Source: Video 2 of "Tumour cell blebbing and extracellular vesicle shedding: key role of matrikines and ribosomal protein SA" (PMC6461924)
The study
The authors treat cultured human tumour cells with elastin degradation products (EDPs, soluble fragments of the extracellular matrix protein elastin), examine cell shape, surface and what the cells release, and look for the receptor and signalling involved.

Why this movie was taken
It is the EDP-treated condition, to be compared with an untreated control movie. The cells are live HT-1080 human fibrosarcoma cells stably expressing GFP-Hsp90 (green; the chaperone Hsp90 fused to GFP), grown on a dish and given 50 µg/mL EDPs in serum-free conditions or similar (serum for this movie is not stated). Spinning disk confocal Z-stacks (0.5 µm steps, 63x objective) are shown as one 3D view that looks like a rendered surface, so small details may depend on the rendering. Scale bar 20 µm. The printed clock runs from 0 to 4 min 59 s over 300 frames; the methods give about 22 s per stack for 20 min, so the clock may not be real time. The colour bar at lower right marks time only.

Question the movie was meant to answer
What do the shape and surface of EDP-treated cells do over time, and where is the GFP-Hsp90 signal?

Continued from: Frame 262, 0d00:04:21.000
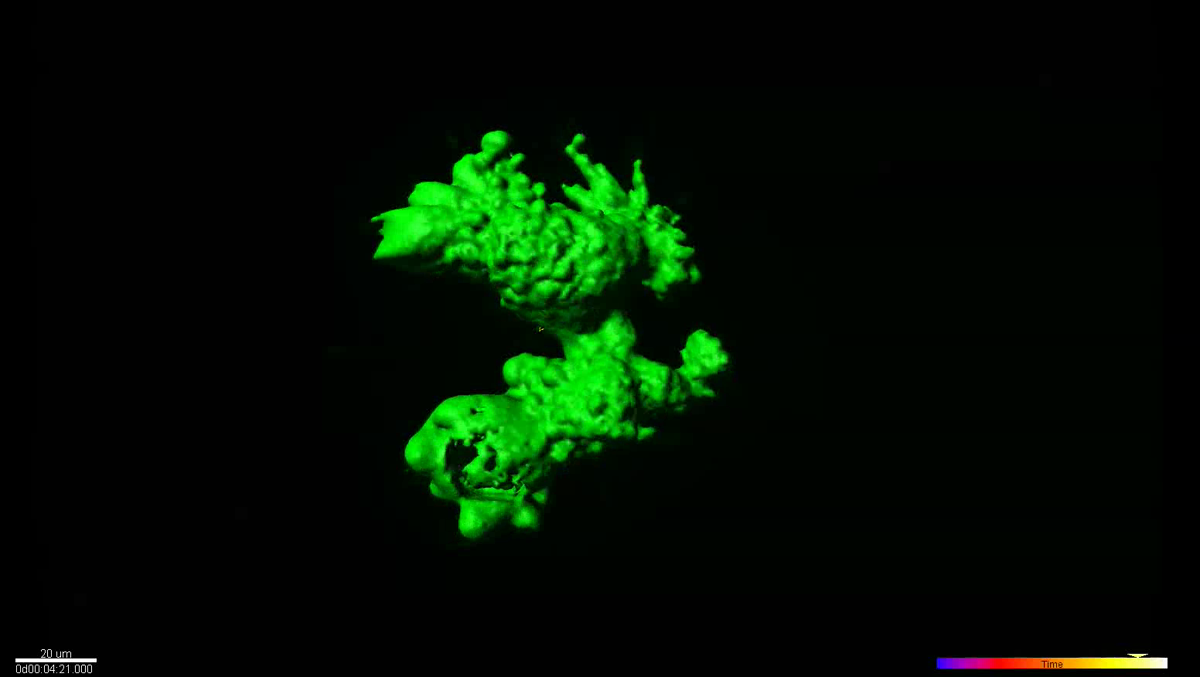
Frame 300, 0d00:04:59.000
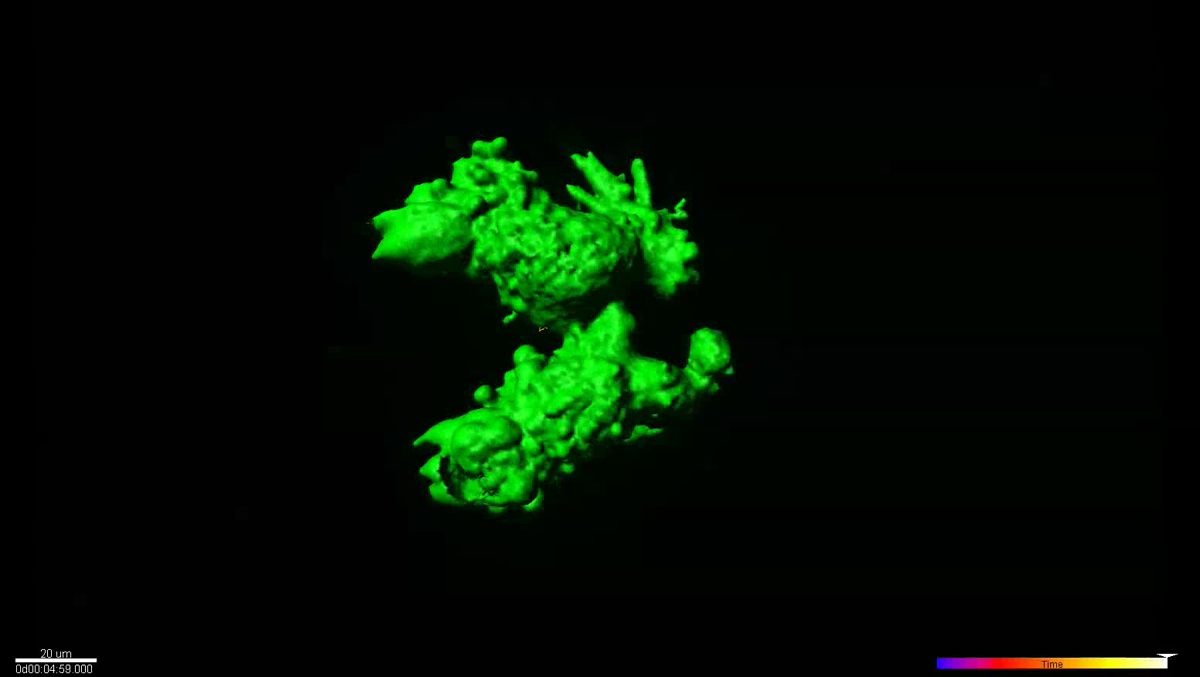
The lower cell pulls its failed blunt end back together, most likely by rebuilding actomyosin beneath the blebs. The smooth dome narrows steadily and becomes a lumpy mass, while the tip bleb sharpens into a spike, probably a retraction fibre. The large underside bleb holds at first, then is absorbed late, moving that edge inward by about 6 µm. As the dome shrinks, the GFP-Hsp90 gap narrows to a crescent between dome and outer rim when seen from above, but a side view of the same cells shows it still open at the end. This gap is therefore recovering without having closed; the bright cytosol around it still argues against lysis. Meanwhile a round bleb about 5 µm wide rises on a visible neck from the upper flank, persists, then shrinks, and the body's coarse knobs become finer.

The upper cell roughens its body. Beads beside its shoulder look nearly detached before rejoining a lobed projection, so they were probably tethered. A spot beyond the long process appears only briefly. The movie therefore ends with sustained blebbing, much of it reversible, in cells that retain GFP-Hsp90; shedding remains unproven, and any EDP effect needs the control.

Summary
HT-1080 cells hold their membrane against a contractile actomyosin cortex. Where that support fails, cytosol carrying GFP-Hsp90 inflates a bleb, and a rebuilt cortex probably then draws it back. Both cells bleb from 0:00 to 4:59. The lower cell vents mainly through its blunt end: large blebs erupt there at 0:32-0:41 and 0:41-0:48, and two of about 12 µm, formed by 1:14, climb the tip and shrink into the body by about 2:20. A second burst, including a curved 20 µm bleb, peaks at 2:01-2:47 and retracts by 3:58. A third begins after 3:58 and is subsiding at 4:59. Both cells also contract, most by 1:14: the lower cell's long process draws in by about 21 µm, then only 5 µm more, and the upper cell's broad flap by about 13 µm. The upper cell blebs at its tapered end, notably at 0:57 and 2:47, and remodels beaded, then tapered, far-edge projections. Growth is abrupt and retraction slower.

Time and size are relative. The clock advances exactly 1 s per frame; 300 separate 22 s stacks would last about 110 min, and a 20 min movie would need about 4 s per stack. Sizes follow the printed bar, which makes the lower cell about 110 µm long, large beside the roughly 20 µm cells in another of the authors' EDP movies.

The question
The movie answers this partly. It shows clearly that these EDP-treated cells bleb repeatedly and reversibly: the two large tip blebs at 1:44 are gone by 2:28, and new ones occupy the same end by 2:47. Their surface alternates between smooth bulges and fine knobs (1:44, 4:59), and the lower cell shortens. GFP-Hsp90 fills the cell bodies, processes, blebs and projections, with gaps at the lower cell's blunt end (0:48, 2:47, 4:21). The rendered surface cannot distinguish cytosolic from membrane-associated Hsp90. Shedding is unproven, because bodies that look separate (2:47) often rejoin stalks or cells. In the authors' untreated control, one cell stays spread, with thin ruffled edges and no rounded blebs, which fits an EDP effect. But that is one cell against two, and these cells already bleb at 0:00, so the movie does not show blebbing start after EDPs are added.

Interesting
First, the GFP-Hsp90 gap recurs at the blunt end (0:48, 2:47, 4:21) during bursts of blebbing. The first two nearly close as neighbouring bulges subside; the third is narrower but still open at 4:59. A side view of the same cells places it on the upper surface, below other parts that are rendered, so a bleb cut off by the top of the imaged stack is unlikely. Dilute cytosol, a transient vacuole or a hollow between blebs remains possible, and the untreated cell also has a few small pits. I am moderately sure it is reversible but unsure of its nature. Raw stacks with a membrane dye, a fluid-phase tracer and propidium iodide would separate bleb, vacuole and leak.

Second, the lower cell keeps blebbing at its blunt end, suggesting persistently weak membrane-cortex attachment there. I am confident of the bias but not the cause. Imaging ezrin, actin and myosin II, then expressing active ezrin or inhibiting myosin, would test it.

Third, the upper cell's separate-looking bodies repeatedly join into beaded stalks, then tapered fingers (4:59). They may be tethered membrane beads that cytosol refills, and could still be sites of later release. I am moderately sure of tethering. Faster membrane-labelled imaging and photobleaching single beads would test continuity; correlative electron microscopy could reveal thin necks.

